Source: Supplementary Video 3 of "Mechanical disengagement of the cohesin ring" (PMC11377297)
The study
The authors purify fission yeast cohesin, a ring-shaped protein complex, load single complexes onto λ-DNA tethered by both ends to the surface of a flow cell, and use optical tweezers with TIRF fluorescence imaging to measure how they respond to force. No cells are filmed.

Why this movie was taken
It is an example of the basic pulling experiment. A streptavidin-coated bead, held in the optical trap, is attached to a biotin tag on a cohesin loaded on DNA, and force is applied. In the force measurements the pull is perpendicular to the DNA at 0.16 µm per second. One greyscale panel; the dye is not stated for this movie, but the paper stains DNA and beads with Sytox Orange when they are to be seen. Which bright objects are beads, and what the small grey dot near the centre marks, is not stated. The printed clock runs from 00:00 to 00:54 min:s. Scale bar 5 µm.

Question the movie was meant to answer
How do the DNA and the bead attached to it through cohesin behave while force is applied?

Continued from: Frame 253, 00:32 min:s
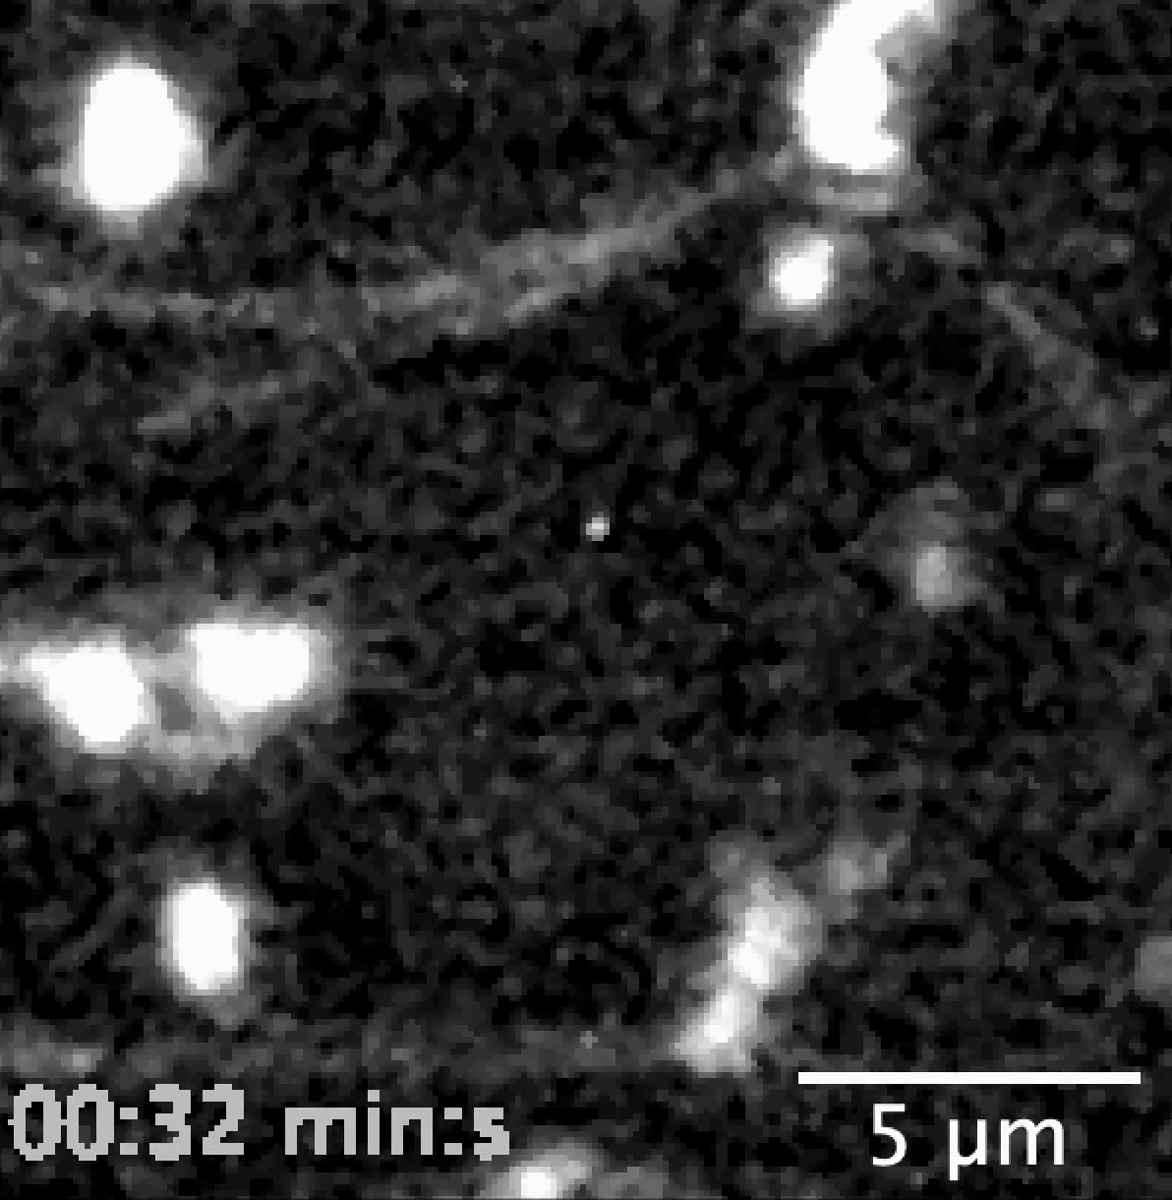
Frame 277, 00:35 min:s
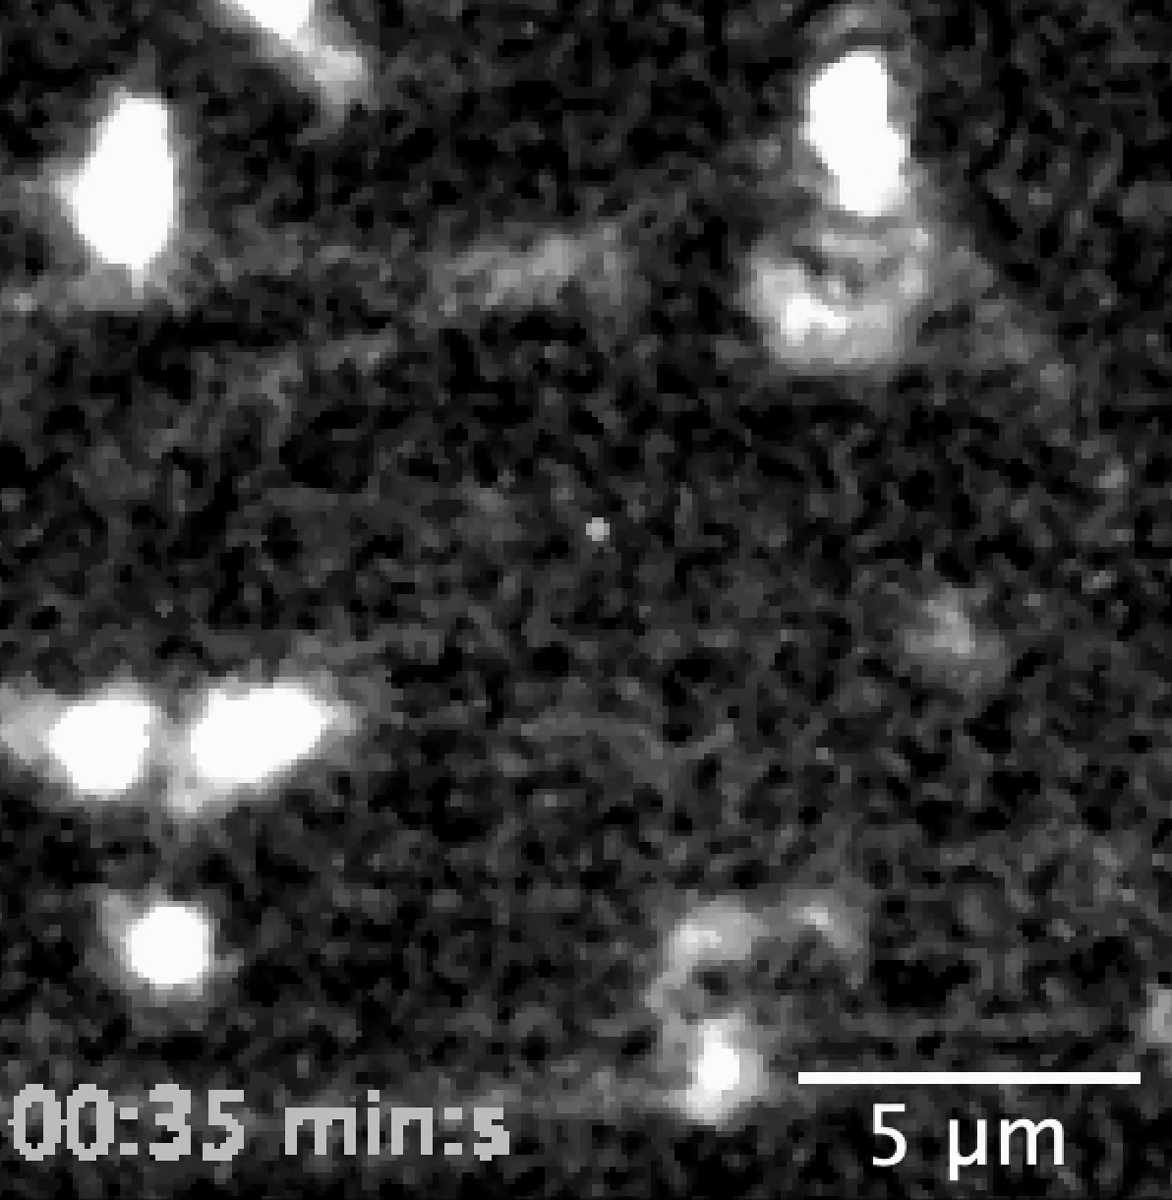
The bead-DNA link holds while the surface goes on travelling. At 00:33 and 00:34 the upper DNA keeps its tent, with the longer arm climbing to the bead and the short arm falling away as a slender curve. By 00:35 the longer side is dominated by a diffuse patch that fades before the bead. The patch lies where the neighbouring strand should end, so it is probably that unloaded molecule, and its fading says nothing about the link. A fainter, steeper line below it and the short arm both still lie along the paths from the tent's outer ends to the bead, as a loaded helix should.

The bead's bright edge shifts toward the DNA by 00:34, as if yielding to load, but overlapping material changed its outline and the bead itself moves less than about 0.1 µm. From 00:33 to 00:35 the upper-left body travels about 0.5 µm with the surface.

The small trailing body opens by 00:35 into a hollow coil touching the bead, probably surface-held DNA loosening or leaving focus. This contact keeps direct sticking as an alternative to cohesin linkage.

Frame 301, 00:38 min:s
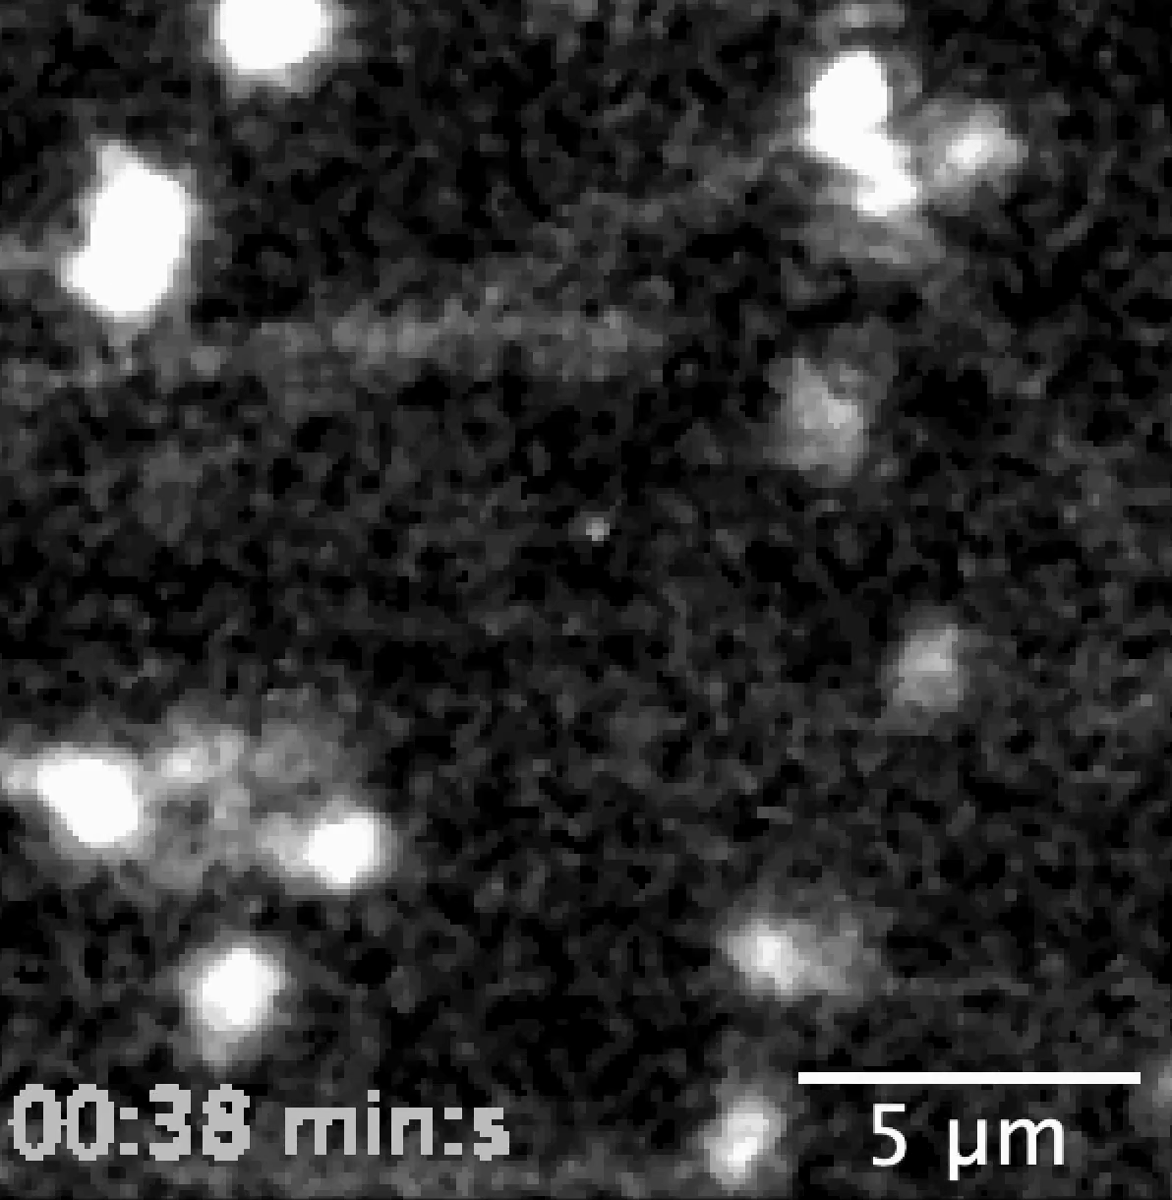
The link to the upper DNA holds, while the small body trailing the bead is pulled out and then lets go. At 00:36 its open coil has drawn out into a bright, kinked tail continuous with the bead. By 00:37 it is a separate, compact body, and by 00:38 it lies about 1.5 µm further away than at 00:35. Surface-held bodies travel about 0.7–0.8 µm, so it probably recoils: a flexible, singly anchored coil that stuck briefly or merely stretched, then relaxed toward its anchor.

The longer side of the tent resolves into two strands by 00:38. One runs nearly level and ends about 2.6 µm short of the bead; a fainter one climbs past it to the bead. This supports one loaded molecule beside an unloaded neighbour with its own anchor. The short arm is clear at 00:36 and, though dim by 00:38, still lies along the straight line down from the bead to the loaded strand's end, so load persists on both sides. The bead barely moves, and cohesin remains the intended, unseen link.

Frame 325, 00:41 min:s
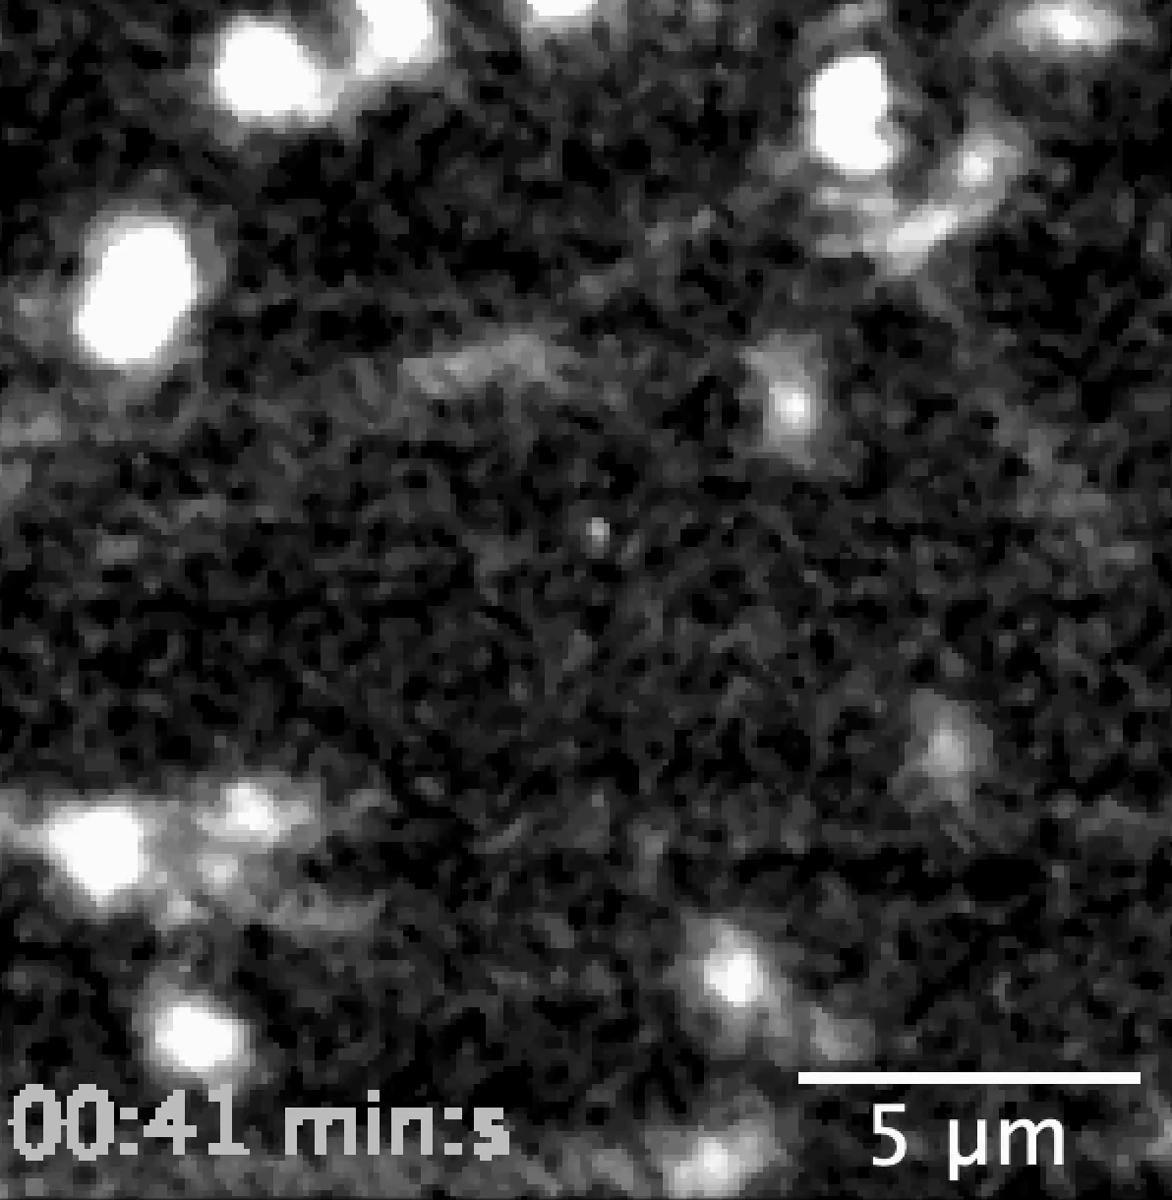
The upper DNA still holds its link to the bead and carries load on both sides. The short arm, dim at 00:38, is clearer at 00:39 and still falls away from the bead at 00:41. The longer side sharpens at 00:39, blurs into a haze at 00:40, then shows as broken segments rising toward the bead; part of this changing brightness comes from the neighbouring strand that it crosses. Such fluctuation suggests remaining slack and modest tension. The bead stays almost still while surface-held bodies travel about 0.7–0.8 µm further, so the stage keeps adding to the pull.

Material pressed against the bead's DNA side swells at 00:40, then opens into a curved coil by 00:41. It is therefore probably flexible DNA, not a second bead. On average it advances with the surface, like a coil with its own anchor, and its contact keeps direct sticking plausible beside the intended cohesin link.

The small trailing body wanders by about a micrometre around a position that moves with the surface, as a singly anchored coil would. Coils at lower left bridge briefly at 00:40 and part again, consistent with thermal motion.

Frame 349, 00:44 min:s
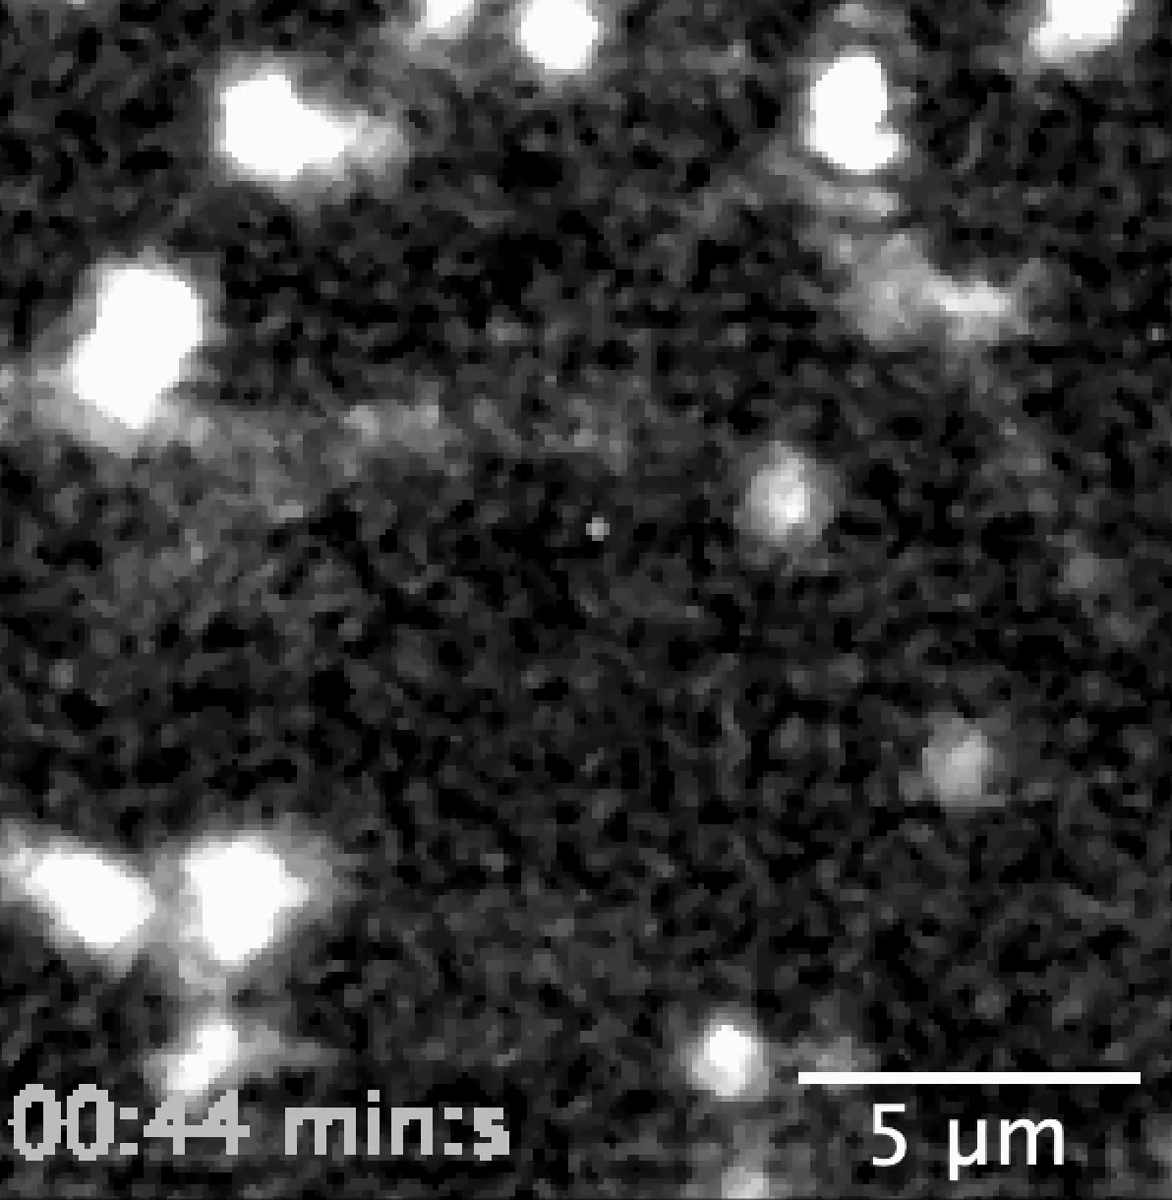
The link between the bead and the upper DNA holds and the pull continues: the bead stays put while the left coils travel about 0.8 µm further away with the surface. At 00:42 and 00:43 the longer arm still climbs to the bead's trailing edge. By 00:44 only faint segments of it remain, above and below a diffuse, nearly level strand, the unloaded neighbour. The short arm is traceable at 00:44, straight along its outer part, so no break is shown. The straight path over the bead is by now more than 40% longer than the distance between the anchors, so the DNA must have given up most of its slack.

The coil against the bead compacts at 00:42, then spreads and moves about 1 µm away by 00:44, with only a thin haze between it and the bead. The haze may be light scattered by the bead. The short arm appears to leave from this coil, but the coil advances with the surface, so it is probably surface-held DNA losing contact. Direct sticking is less compelling, but not excluded.

The small trailing body moves about 1.4 µm with the surface, mostly in one jump, as a fluctuating coil with its own anchor would.

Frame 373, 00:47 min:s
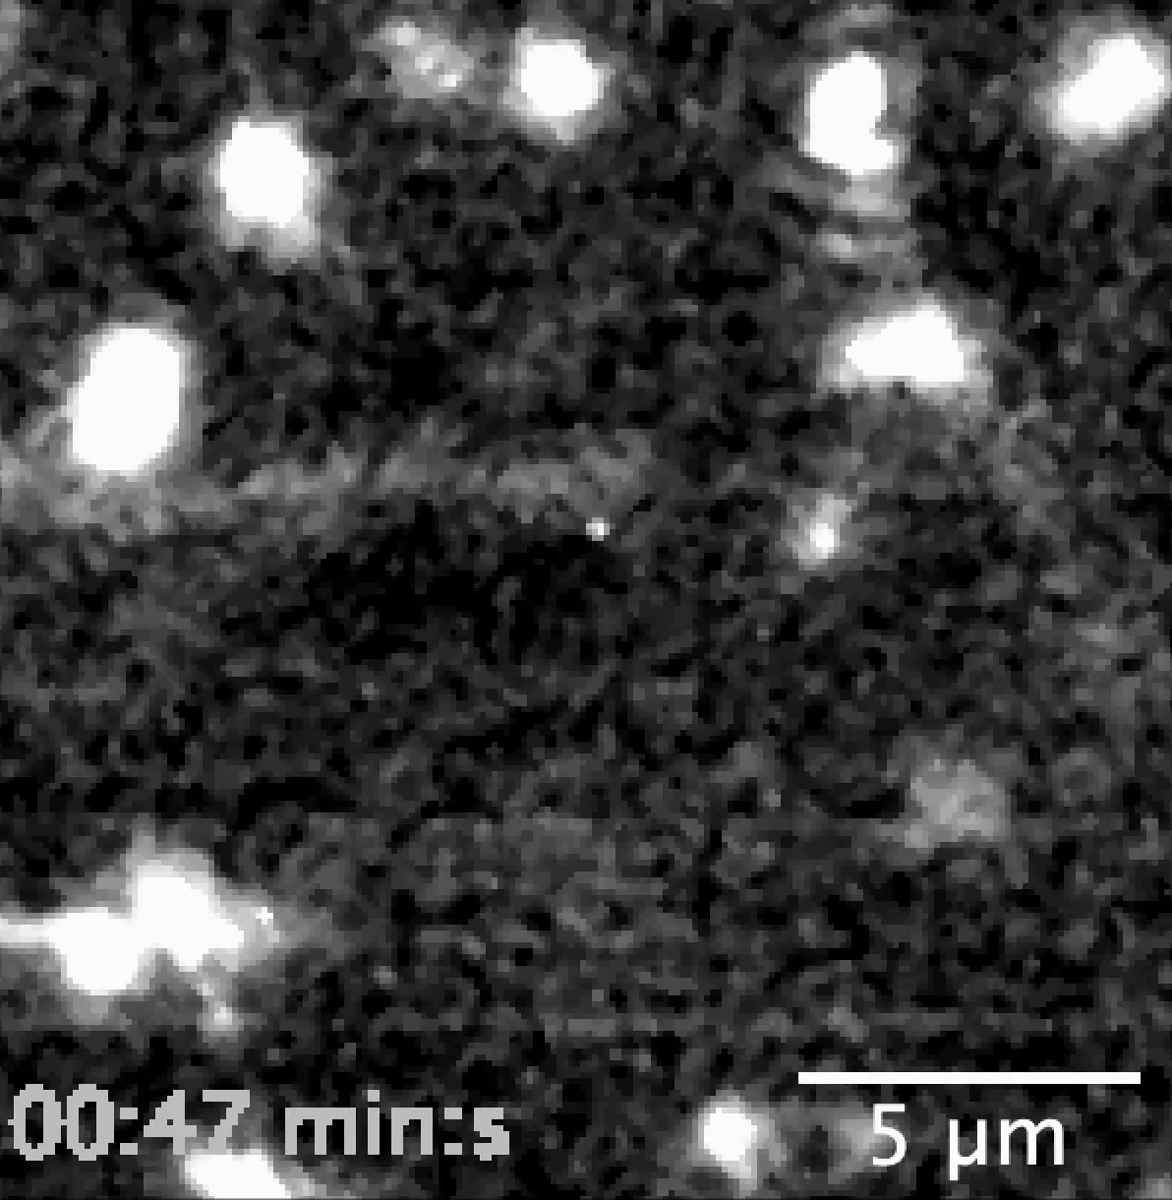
The bead still holds one loaded DNA molecule, seen best at 00:46. There a thin, nearly straight arm climbs steeply toward the bead from the longer side, clearly diverging from a second strand that lies almost level and ends short of the bead. That strengthens the reading of one pulled helix beside an unloaded neighbour. By 00:47 the level strand dominates and the pulled arm has faded on the longer side, but a dim short arm still lies along its straight path to the bead. The link therefore probably persists; arms have faded and returned before.

The coil near the bead unwinds into a curved thread at 00:45, gathers against the bead at 00:46, then compacts apart from it by 00:47. Its net shift, about 0.8 µm, matches the surface-held bodies, as does the small trailing body's. Both are therefore probably singly anchored DNA, not cargo on the loaded helix.

The bead stays still as most surface-held bodies recede 0.6–1.1 µm, in keeping with the steady travel of about 0.25 µm/s since the pull began.

